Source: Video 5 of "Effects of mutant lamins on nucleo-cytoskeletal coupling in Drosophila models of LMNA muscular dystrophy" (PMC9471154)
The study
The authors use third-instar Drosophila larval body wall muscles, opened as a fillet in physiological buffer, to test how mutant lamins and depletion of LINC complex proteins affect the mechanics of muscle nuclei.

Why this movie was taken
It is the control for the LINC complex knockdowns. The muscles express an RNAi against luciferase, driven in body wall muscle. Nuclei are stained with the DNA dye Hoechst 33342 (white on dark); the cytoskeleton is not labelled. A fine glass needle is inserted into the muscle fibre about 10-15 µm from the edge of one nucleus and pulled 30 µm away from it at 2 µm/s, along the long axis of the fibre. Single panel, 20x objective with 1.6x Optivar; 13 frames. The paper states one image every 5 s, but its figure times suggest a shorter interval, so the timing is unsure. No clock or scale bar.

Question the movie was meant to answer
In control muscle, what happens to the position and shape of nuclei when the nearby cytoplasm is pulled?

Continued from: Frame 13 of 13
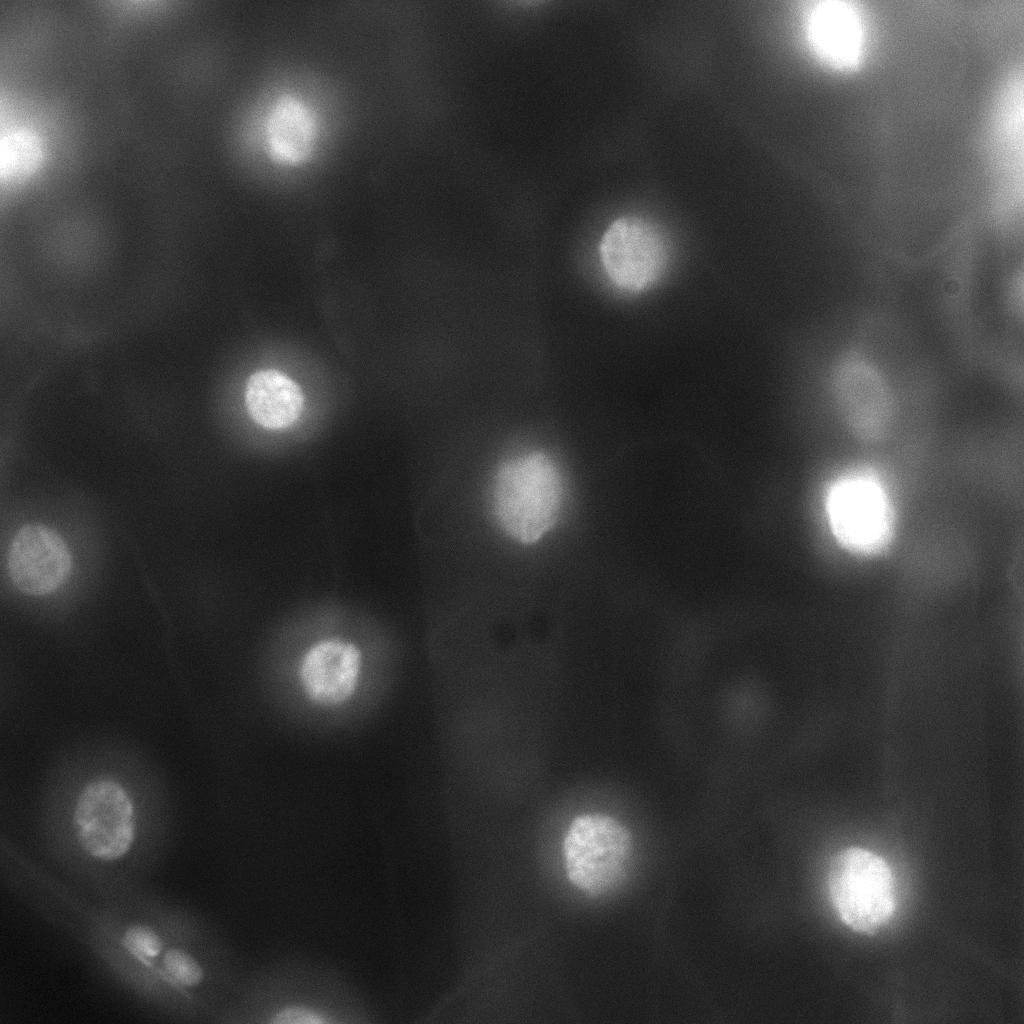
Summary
A larval muscle fibre is a single cell whose nuclei sit in a connected cytoskeleton, so a local pull can move and stretch a nucleus. As the needle retreated (about frames 3-6), the target nucleus followed by a little under a third of its travel. It became about 5% longer than in frame 1 and, at most, 5-10% narrower. Nuclei ahead and behind moved about two fifths as far, as force spread along the fibre. The strain held through frame 9. At frame 10 the needle was gone, and the nucleus sprang back within one interval, regaining its starting length and becoming about 5-7% wider than in frame 1. It then stayed nearly still through frame 13, while the nucleus ahead kept creeping back slightly.

Measured against frame 1, only about two thirds of its lengthwise displacement returned. Frame 1 was probably already preloaded: after release the nucleus was rounder than at the start and lay well to the side of its starting position, as if the inserted needle had been pressing on the fibre.

The needle's full steps cover about a third of its travel per frame. At 2 µm/s over 30 µm this gives about 5 s per frame, in agreement with the stated interval.

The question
In this control muscle, pulling nearby cytoplasm mainly carried the nucleus along the fibre, by nearly half its own length, and stretched it modestly. Frames 1, 5 and 9 show this. Frames 10 and 13 show that the stretch was fully reversed and position partly recovered. The movie answers clearly what happens to this one nucleus, but the size of the permanent shift only partly: there is no frame before insertion, and neighbouring tissue moves too. The response fits coupling between nucleus and cytoplasm and a resistant lamina and chromatin, but does not show which links carry the force. In the companion movies the nucleus followed by about 40% of the needle's travel after Koi depletion and about 10% after Msp300 depletion. These are single examples, but they show that displacement alone is no measure of LINC integrity. In cardiomyocytes, LINC complexes were mostly dispensable for passing contractile strain to the nucleus [PMC12611788], so drag from myofibrils remains a real alternative.

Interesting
1. A far-side fibre moved by itself. One nucleus slid as far as the target, at a steady pace that began before the needle moved and continued after release, and its spacing to a nucleus farther along fell by about 10%. In the fibre beside the target, nuclear spacing also fell by about 3-5%, whereas the spacing between the nuclei ahead of and behind the target hardly changed. Weak contraction is plausible (moderate confidence; the two far-side nuclei may lie in different fibres). Test with calcium imaging, a sarcomere marker and calcium-free buffer.

2. The target kept part of its displacement while its stretch reversed. It ends about 15% of its length along the pull direction, compared with about 5-6% for other nuclei in and beside the fibre, so roughly a tenth of its length is not explained by shared movement. The cytoplasm or its anchors near the needle may yield before the nucleus does (low to moderate confidence, given preload and drift). Test by imaging before insertion, following longer recovery, and tracking labelled Z-discs and microtubules.

3. The nucleus has a small point facing the needle, present before visible pulling and after release, while its chromatin looked more ridged under load and smoother afterwards. The ridges appeared during the pull and vanished at release, and the texture of the nucleus ahead changed much less. The point could be a local lamina weakness or insertion damage, and the ridges envelope wrinkles (low confidence; focus could mimic both). Test with labelled lamin, confocal stacks and a leakage reporter.

